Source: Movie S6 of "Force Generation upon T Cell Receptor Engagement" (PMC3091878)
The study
The authors bring single human primary CD4+ T cells into contact with an artificial antigen-presenting cell, a 2.8 µm bead coated with antibodies against T cell surface receptors, and study the cell's mechanical response with a biomembrane force probe. In the probe, the bead is attached to a red blood cell that acts as a soft spring.

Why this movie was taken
It looks at the actin cytoskeleton during the encounter. The T cell expresses LifeAct-mCherry, which labels polymerised (F-) actin. The bead carries anti-CD3, which engages the T cell receptor complex. Left panel: DIC, with the T cell held by the left micropipette and the bead and red blood cell held by the right micropipette, which the operator can move. Right panel: mCherry channel of the same field, shown in an intensity colour code (no colour key is given). Frames every 4 s, 80 frames, so about 5 min if none are missing; no clock is printed. Scale bar 5 µm.

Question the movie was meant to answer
How do the T cell's shape and its F-actin distribution behave before and after contact with an anti-CD3 bead?

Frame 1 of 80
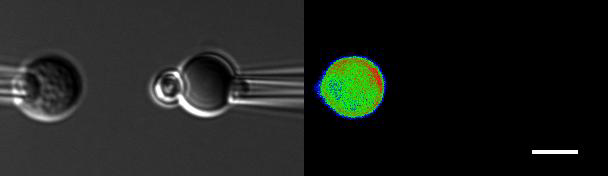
A primary human CD4+ T cell is at rest, held by gentle suction and not yet touching the anti-CD3 bead, which sits several micrometres away on its red blood cell spring. The T cell keeps its shape through a thin cortex of F-actin and myosin under the membrane, which is under tension and turns over constantly. In other work, engaging the T cell receptor complex triggers kinase signalling that activates actin nucleators such as Arp2/3, so the cell can push, spread and later pull on the surface it has recognised. Anti-CD3 bypasses peptide-MHC recognition and engages the receptor complex directly, so the experiment asks whether that local signal reorganises actin and shape.

For now the T cell is nearly spherical, about 7 µm across and without protrusions, apart from the small tongue drawn into the pipette. LifeAct-mCherry signal fills the cell, probably because cortex above and below the focal plane and unbound probe both contribute. Assuming the code runs from low at the cell edge to high inside, F-actin is already somewhat enriched in a cortical patch on the side facing the bead. Since there is no contact, CD3 engagement by this bead cannot have caused it; it is probably pre-existing cortical asymmetry, and later accumulation must be judged against it.

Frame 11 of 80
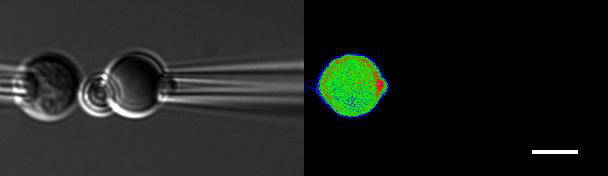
The T cell has met the anti-CD3 bead and is building F-actin at the contact. The patch facing the bead at rest faded before touch, while weaker ones came and went elsewhere, so it was a passing fluctuation of the resting cortex rather than a stable pole. When the bead arrives, about 25 to 30 s in, it slightly dents the cell, and LifeAct-mCherry is at its lowest there. Roughly 10 s later a compact F-actin focus fills a small pointed bulge exactly at the contact. Averaged along the rim it is so far no stronger than the resting patch was; its tightness and its place inside a bulge set it apart. That timing and place fit local nucleation, probably by Arp2/3 downstream of CD3 signalling, pushing the membrane outward.

The cell seems already to be pushing. While the focus and bulge form, over the last 8 s, the probe's pipette retreats only about 0.1 µm, yet the bead moves back some 0.3 µm more than that and tips sideways and out of the focal plane on its red blood cell. The operator's larger step back, about 0.5 µm, came before the focus appeared, so pulling on adherent membrane could have started the bulge but cannot account for most of it.

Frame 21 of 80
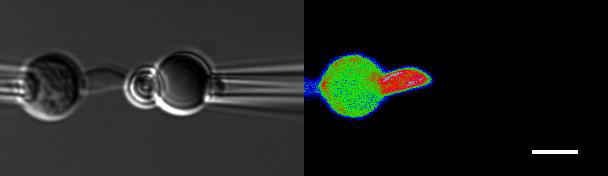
The T cell has built a thick, F-actin-rich protrusion about 5 µm long that reaches to the anti-CD3 bead, in about 40 s. Operator pull probably helped at first. As the red cell's pipette backed away, the bulge drew out into a thin, tether-like tip, with most F-actin left at its base. Within about 8 s the F-actin focus was at the bead end of a narrow stalk.

The stalk then thickened to roughly 2 µm while lengthening, with F-actin strongest in its outer half before filling it to the base. A tube pulled passively would be expected to stay thin or narrow, so widening and a bowed outline favour active polymerisation, probably Arp2/3 nucleation sustained by CD3 signalling at the contact. The red cell shows no obvious stretch, so the continuing retreat may largely be making room.

The cell body stays round and about the same size with no comparable F-actin gain, so the response is local; the extra membrane probably comes from surface folds.

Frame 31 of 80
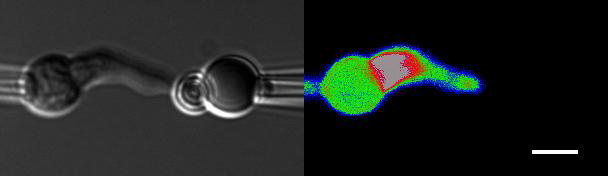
The T cell keeps extending toward the retreating bead, but it has moved its main F-actin mass from along the protrusion to its base. The protrusion roughly doubles to 10-11 µm in 40 s. Within about 8 s its middle loses LifeAct-mCherry signal while a much stronger zone appears beside the cell body, then grows and widens to about 4 µm. The thicker cell body stays dimmer, so thickness alone cannot explain this. Local assembly at the base with disassembly farther out seems likely; rearward flow, perhaps myosin-assisted, could contribute.

A smaller F-actin patch persists at the bead end, weakening late, beyond an F-actin-poor neck. DIC shows the stalk continuing to the bead, so the link is intact.

Granular cytoplasm appears to enter the widened base as the body shrinks slightly, suggesting that contents are being moved forward. The bead and the red cell's pipette retreat together without obvious red-cell stretch, so the cell is not yet visibly pulling.

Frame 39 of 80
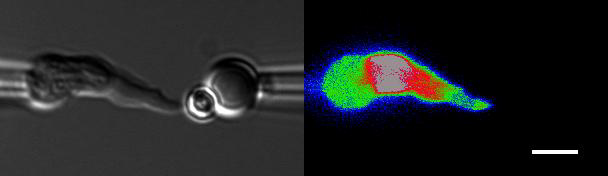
The T cell has slowed its extension to about 1 µm in 32 s and is now consolidating the protrusion. The probe's pipette hardly moves and does not shift sideways, yet the bead swings sideways by just over 1 µm and tips out of the focal plane as the stalk's tip advances, carrying the red cell about 0.5 µm sideways with it. This fits residual off-axis pushing better than operator pull, and no red-cell stretch indicates net pulling.

The main F-actin mass stays at the base instead of travelling back into the body, which weakens continuous rearward flow and favours sustained local turnover. Its signal is at the top of the display range, so any change in its peak level is hidden. LifeAct-mCherry first evens out between neck and tip, then rises just ahead of the base, reaching several micrometres into the stalk. Renewed assembly or forward spread of the network could explain this. A focus shift probably exaggerates the last jump and the reappearing neck, but the rise began before it.

Granular cytoplasm advances farther into the base, so body and base increasingly merge. Forward transport of contents therefore continues, perhaps driven by cortical contraction behind them.

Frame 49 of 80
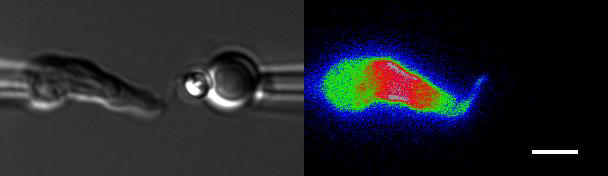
The T cell is losing its stiff grip on the anti-CD3 bead: the outer protrusion becomes a thin, bent tether while the thick part remains. As F-actin at the tip briefly brightens, the bead starts back toward the probe axis, and it travels nearly 2 µm over about 30 s, carrying the tip and, by about half as much, the red cell with it. The pipette hardly moves, so this is not operator pull. A released spring would snap back, so the slow return suggests that the sideways push fades gradually as the F-actin-poor neck yields, letting the tilted red cell right itself. Active pulling is possible, but the curved link and lack of clear red-cell stretch argue against strong tension.

The tether then thins and loses LifeAct-mCherry, probably through net actin disassembly, though late defocus exaggerates this. Meanwhile the thick protrusion draws back and bends to the other side, so it ends bluntly about 2 µm short of the bead.

At the base, the F-actin peak shrinks from a broad block to strips along the two sides, while moderately high signal extends forward. This decline starts before most of the bead's return and the body does not dim comparably, suggesting redistribution plus net disassembly rather than bleaching alone.

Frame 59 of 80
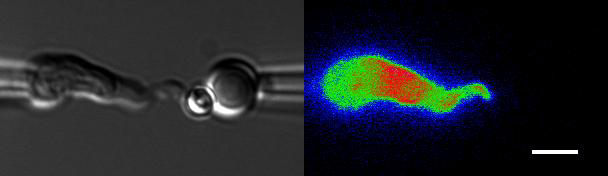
The T cell rebuilds its link to the anti-CD3 bead from the contact end. For about 12 s the tether stays thin and poor in LifeAct-mCherry. A compact F-actin focus then appears at the bead by frame 54, while the strand behind it is still dim. Over the next 20 s the F-actin extends back to the thick protrusion, and the tether becomes a continuous process about 1.5 µm wide. Drift of the process into the focal plane may add signal, but this order favours new assembly at the contact, probably Arp2/3 nucleation from persisting CD3 signalling, with later flow or filling toward the cell. The weakened grip in the last note was therefore temporary.

As the process thickens, it arches and the bead swings nearly 2 µm sideways, taking the red cell almost 1 µm with it while the pipette stays still. Deflecting the probe this way fits renewed pushing rather than taut pulling.

Meanwhile, the thick protrusion's blunt end draws back 1-2 µm and its base loses its strongest F-actin, while that end brightens late. Actin thus probably turns over at the base as assembly resumes farther out.

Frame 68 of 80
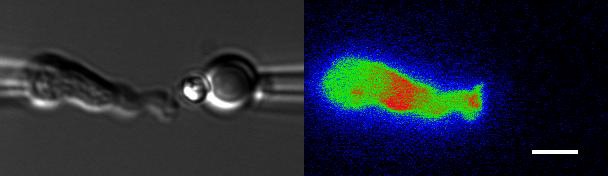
The T cell broadens the rebuilt process and turns its narrow tip into a wide, F-actin-rich end facing the anti-CD3 bead. First, the process thickens to about 2 µm. A fine F-actin-rimmed loop with a dim centre then appears beside the contact and fills over the next 8-16 s; DIC shows a small curled lobe there. This could be a membrane ruffle or a small bleb acquiring cortex. By frame 68 the end flares to 3-4 µm, with a central F-actin focus, as if spreading driven by CD3 signalling, probably through Arp2/3, is replacing simple lengthening.

From the start of the interval the bead drifts back toward the probe axis, more than 1 µm in about 30 s, and the red cell follows it, while the arch straightens and the outer process moves to the other side. A last quick step, about 24 s in, also tips the bead out of the focal plane. Sideways pushing has probably eased gradually while the tip remodelled. The flare sits off-centre, with only its upper horn clearly near the bead, so it is not yet a cup, and contact elsewhere is uncertain.

The basal F-actin zone shrinks toward one side as the outer process fills, consistent with continued turnover.

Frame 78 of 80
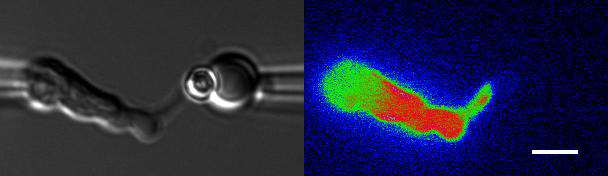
The T cell gives up the flared end and links to the anti-CD3 bead by a single narrow process, while loading F-actin into the thick protrusion behind it. Within about 8 s, the flare's bead-side horn grows out and the rest rounds into a blunt knob. The earlier idea that spreading was replacing lengthening therefore did not hold: no cup forms.

F-actin first enriches at the flare, then fills the gap back to the basal zone by frame 73, with local peaks at the waist behind the knob and along the base. The body stays dimmer, so net assembly or actin flow within the protrusion seems likely; myosin-driven compaction is a guess.

The process comes to span about 4 µm, mostly because the knob draws back and swings away by 2-3 µm. Pushing along the probe still shows: with the pipette still, the bead is driven about 1 µm back over the red cell and out of the focal plane by frames 73-75, then returns most of the way by frame 77. Tension would have drawn it toward the cell, so a stiff, pushing process that then yields is more plausible. Its dim, broad phase is largely this excursion out of focus: F-actin is still visible in it at frame 78.

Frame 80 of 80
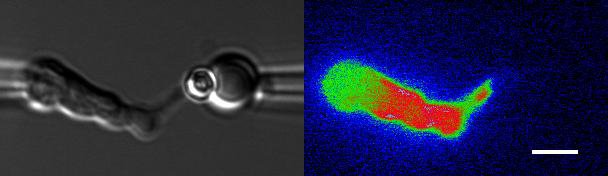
The T cell ends the movie still linked to the anti-CD3 bead and still redistributing F-actin, with only small changes in these 8 s. The bead and red cell stay essentially still while the knob shifts about 0.4 µm toward the probe axis, so this is the cell rearranging rather than being moved by the operator. The process keeps a compact F-actin focus 1-2 µm short of the bead, which drifts slightly sideways and cellward with the process and becomes a little clearer. A dimmer stretch separates it from the knob, so local turnover probably sustains it. The strongest LifeAct-mCherry signal also edges forward into the waist and knob, though this is barely above frame-to-frame noise.

Overall, the round, quiescent cell became a long, remodelling protrusion with shifting F-actin centres after contact. Continued CD3 signalling probably drives this: in the same study, a LifeAct cell held against an anti-CD18 bead stayed round and sent out no such protrusion, although that is one cell per condition. This movie shows neither a stable cup nor clear pulling.

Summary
Anti-CD3 on the bead engages the T cell receptor complex, which in other work signals to actin nucleators such as Arp2/3 [PMC4355629]. At rest (0 s) this CD4+ T cell is nearly round, with only a passing cortical F-actin patch. The bead touches at about 25-30 s. By 40 s a compact F-actin focus fills a bulge at the contact and the bead is being pushed back, and by 80 s an F-actin-rich protrusion about 5 µm long reaches the bead. It doubles in length by 120 s while the main F-actin mass moves to its base. The base then widens and granular cytoplasm enters it, so body and protrusion merge. By 192 s the outer link is a thin, F-actin-poor tether. From about 212 s F-actin reappears at the bead and fills back toward the cell. The tip flares at 268 s; the flare then becomes a knob, which draws back and leaves one narrow process to the bead. That process pushes the bead back about 1 µm before yielding. At 308-316 s F-actin fills the thick protrusion behind the knob.

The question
The movie answers this clearly for one cell, but only partly as to cause. Before contact the cell is round and its F-actin nearly even (frame 1). After contact it polarises toward the bead: F-actin concentrates at the contact (frame 11), fills the protrusion (frame 21), then shifts between base and tip while the cell elongates (frames 31-80). Timing and place implicate CD3 engagement. Companion movies of the study support this: a LifeAct cell on an anti-CD18 bead stayed round with no protrusion, while one on an anti-CD3 plus anti-CD18 bead also built F-actin at the contact but wrapped the bead instead of growing a long process. Each is a single cell, early operator pull may have helped slightly, and the pre-contact record here is under 30 s. Background rises late while the body keeps its level, so the display was probably rescaled, and the base is at the top of the display range in the middle of the movie; enrichment within a frame is safer than intensity across time.

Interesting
1. The F-actin maximum alternates between contact and base (frames 21, 31, 59, 78). This could mean separate assembly zones or transport between them. I am fairly sure of the pattern, unsure of the cause. Photoactivatable actin, with Arp2/3, formin or myosin II inhibitors, would help separate these.

2. The weakened tether regains F-actin first at the bead (frames 49-59). Persisting CD3 signalling could rebuild the link locally. Confidence is moderate, because the process moved through the focal plane. Z-stacks with a calcium or kinase reporter, and a Src-family inhibitor added at the tether stage, would test it.

3. The bead swings up to 2 µm sideways, and out of the focal plane, while the pipette stays still, tilting the red cell by about half as much and without clear stretch (frames 39, 59, 75). Another cell in the study, also on an anti-CD3 bead, shows similar off-axis swings. The protrusion may push off-axis, a force the probe's axial readout would largely miss. I am fairly sure of pushing, less so of its direction and size. Three-dimensional bead tracking with a stationary pipette, before and after latrunculin, would test whether it needs actin. Comparing many anti-CD3, anti-CD18 and doubly coated beads would show whether integrin adhesion turns a long, pushing process into a stable cup.

